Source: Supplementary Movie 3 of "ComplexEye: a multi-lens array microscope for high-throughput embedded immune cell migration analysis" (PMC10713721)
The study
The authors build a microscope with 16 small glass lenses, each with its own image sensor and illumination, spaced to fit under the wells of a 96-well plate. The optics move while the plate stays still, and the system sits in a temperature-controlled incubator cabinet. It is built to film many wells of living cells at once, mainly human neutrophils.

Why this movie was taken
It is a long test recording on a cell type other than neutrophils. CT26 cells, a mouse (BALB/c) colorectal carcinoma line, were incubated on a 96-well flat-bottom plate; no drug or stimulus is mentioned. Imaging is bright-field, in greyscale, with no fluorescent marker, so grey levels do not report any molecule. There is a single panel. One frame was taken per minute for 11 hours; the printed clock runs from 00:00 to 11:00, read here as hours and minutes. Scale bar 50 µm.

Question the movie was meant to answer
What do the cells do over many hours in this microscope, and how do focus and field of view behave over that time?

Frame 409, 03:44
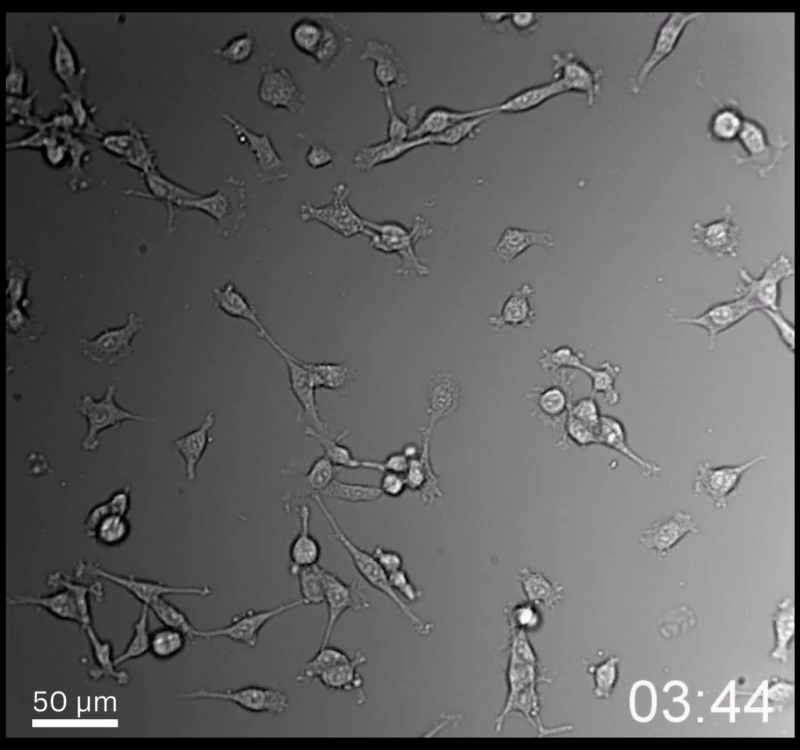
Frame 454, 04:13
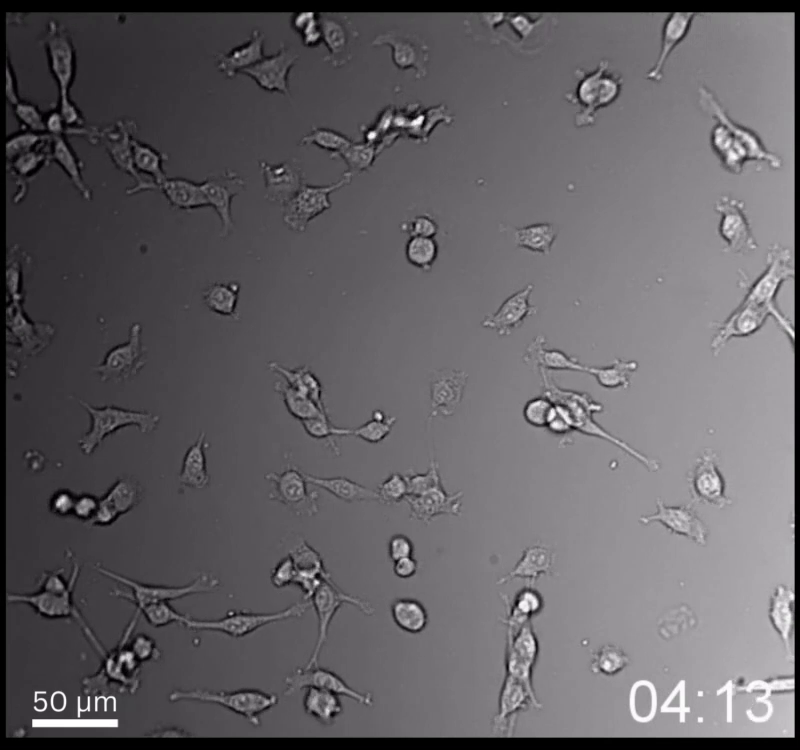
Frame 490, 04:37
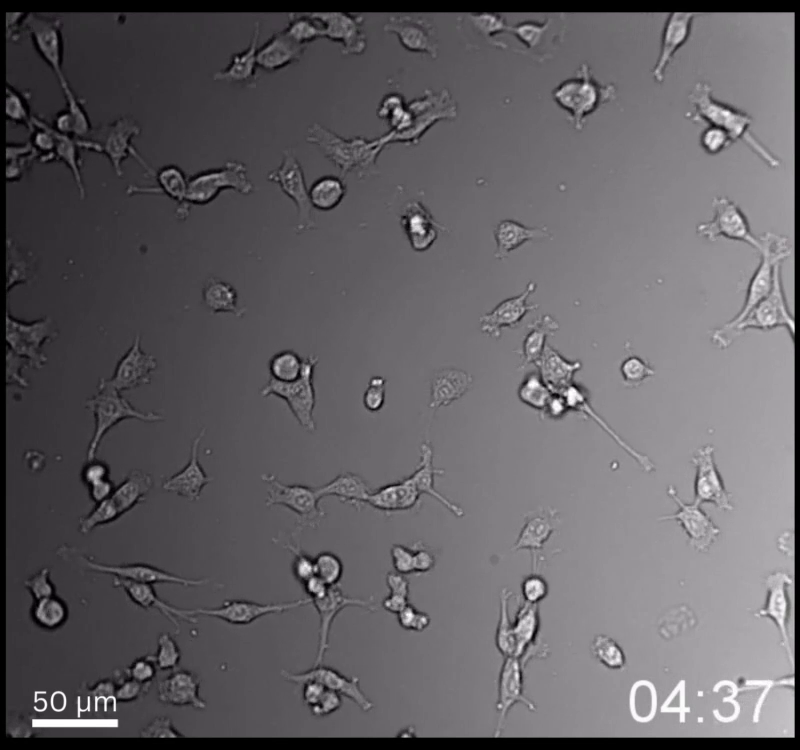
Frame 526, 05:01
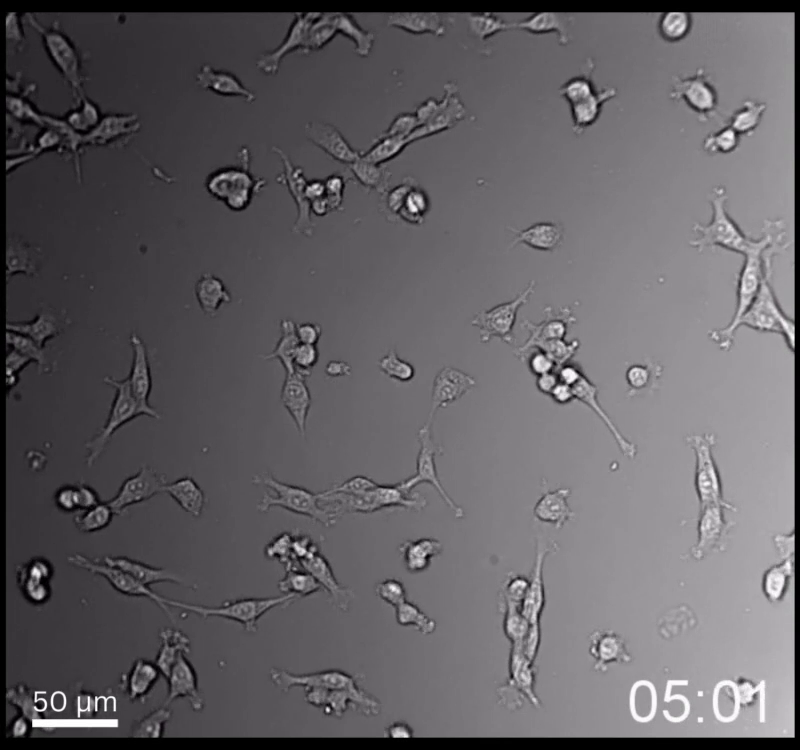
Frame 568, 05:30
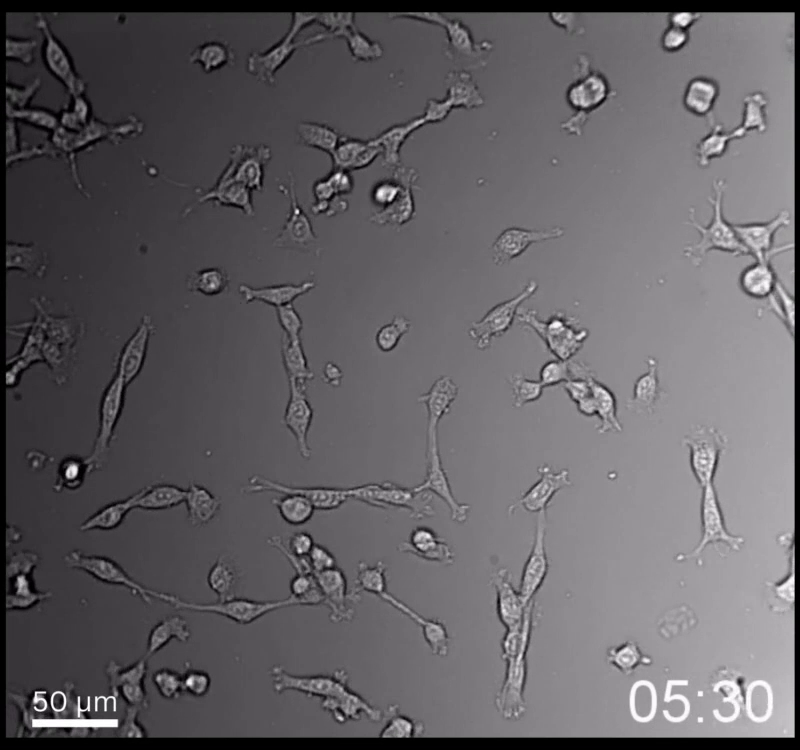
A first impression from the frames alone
One isolated CT26 cell repeatedly swaps its protruding end along one axis for over four hours with almost no net travel. Seen: from about 03:08 to 07:36 the cell stays at nearly the same place. Its narrow process appears on one side, then the other, then on both ends, mostly along the same left-right line. It joins neighbours only around 07:52. The notes record two reversals, but the contact sheets suggest a longer series. Known: protrusion-retraction oscillation can occur when neither end wins the competition for actin assembly and contractility. Inference: this may be a polarity oscillator rather than a random walk, with the axis held by leftover adhesions, matrix or a surface feature. The regularity has not been measured.

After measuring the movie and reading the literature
A lone cancer cell shuttles to a rhythm
One isolated mouse colon cancer cell in an ordinary culture well crawled back and forth over the same 21-micrometre path about every 55 minutes for three and a half cycles, each time building its new front on the side where its tail had just pulled in.

The first reader saw an isolated CT26 cell swapping its protruding end for over four hours and suggested an oscillator. The observation holds: the cell body itself shuttles. The claim is limited to one cell and 3.5 cycles. There is no second CT26 recording, and no perturbation or molecular marker, so mechanism is untested.

The cell was followed from frame 355 to contact at about frame 760. Along an axis near horizontal it turns at 217, 249, 272, 301, 321, 360, 385 and 412 min. The stroke is about 21 um, turning points repeat within 2 um, and the cycle is 55 +/- 5 min. The two ends are in antiphase (r = -0.75). An immobile object moves only 0.2 um SD, so the stage is not responsible.

Several measurements weaken the oscillator reading. The autocorrelation peak was matched in 0.3% of bounded random walks, but 17 track segments were screened, giving about 0.05. A spectral test did not separate the cell from chance. After about 415 min both ends stay out together. Small net displacement is common in other cells; only the regularity stands out, and 0 of 15 other segments, some of them debris, matched it.

Close views show the body moving to one end and trailing thin fibres. In 7 of 8 re-extensions viewed, a ruffling patch then appears at or beyond the fibre's far end and fills back to become the new front; the eighth was missed between frames. In 3 of 4 left cases the patch lies beyond the last fibre tip visible, so guidance by fibres is a possibility (about 0.4), not a finding.

What sets the limits? On printed lines, cells turn at the edge of their own footprint and the stroke grows. Here the left limit matches the edge of previously covered ground, but the right limit lies well inside ground neighbours had crossed. The body stroke did not grow, though the right tip reached about 5 um further. A footprint edge may explain one side, not readily both. Shuttling began after a long tail to a neighbour pulled in, a timing match only.

The source paper mentions this movie only as a long CT26 recording. The behaviour is known in kind in MDCK, Caco2 and RPE1 cells on lines, MDA-MB-231 on microlanes and melanoma cells on post arrays. What remains is one well-measured example without an imposed track, worth a population test.

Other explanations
1. Random walk of a slow cell: about 0.15. Against: regular intervals and repeated tip positions. For: corrected P about 0.05, spectral test negative, n = 1.
2. Reflection at the edge of a deposited footprint (d'Alessandro 2021): about 0.25 as cause of both reversals. FOR: the left limit matches the edge of ground covered before frame 355 (coverage 1.0 at -26 um, 0.24 at -30, 0 at -34); initial stroke and period resemble theirs; the right tip reach grew slightly. AGAINST: the right limit lies inside ground neighbours had crossed, out to beyond +70 um, and the body stroke did not grow. Masks are slightly dilated; a cell may treat its own track differently. The needed test (clean versus conditioned plastic) cannot be run.
3. Scratch, groove or contaminant holding the axis: about 0.1. None visible, but bright-field could miss it.
4. Pull from a neighbour by a tether: about 0.03 during the oscillation; the tail had gone by frame 353. Its loss may have started the behaviour (timing only, n = 1).
5. Stage drift, identity swap or repeated frames: not supported by any check.
6. Pre-mitotic or dying cell: no rounding or blebbing seen; it later spreads on the cluster.
The probabilities overlap: 2-4 concern what sets the limits of a real oscillation.

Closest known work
NEAREST: PMC8257581 (passages opened; d'Alessandro 2021). Isolated MDCK and Caco2 (colorectal cancer) cells on 1D fibronectin lines oscillate; MDCK start at about 20 um and under 1 h, then amplitude and period grow, explained by footprints. RPE1 also oscillate and the authors leave another origin open. Same: regular shuttling, initial stroke and period. Left as new: one CT26 cell doing it in a well with no reported pattern, constant body stroke, with one limit inside ground already crossed by others.
PMC7153896 (opened; Zhou 2020): MDA-MB-231 shuttle on short microlanes, reversal about 100 min; walls imposed.
PMC5436877 (opened; model of Park 2017): melanoma cells on post arrays with antiphase lamellipodia; axis imposed.
PMC11062138 (opened): review of oscillatory states in 1D.
PMC10014943, PMC7380942 (abstracts only): Rac/Rho oscillation models and waves.
CT26 search: nothing on single-cell oscillation.

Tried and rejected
First segmentation gave no output; a second threshold was too loose; a check was used. Frames after 731 dropped from the rhythm analysis. Whole-image phase correlation was unreliable because cells dominate it; debris was the drift control. Spectral-peak fraction failed to separate the cell from the nulls. Union-area ratio did not single the cell out (2.2-2.6; most others 1.9-3.3). Right versus left reach is asymmetric (R>L in 67% of frames). The next best tracks (frames 155-327: peak 0.45 at 61 min, 3 turns; frames 279-483: 0.39 at 68 min, 2 turns) have too few turns to call rhythmic; the first was viewed, with the wanderer of frames 461-833. No paper on CT26 or unpatterned plastic was found in nine searches, a limited search.

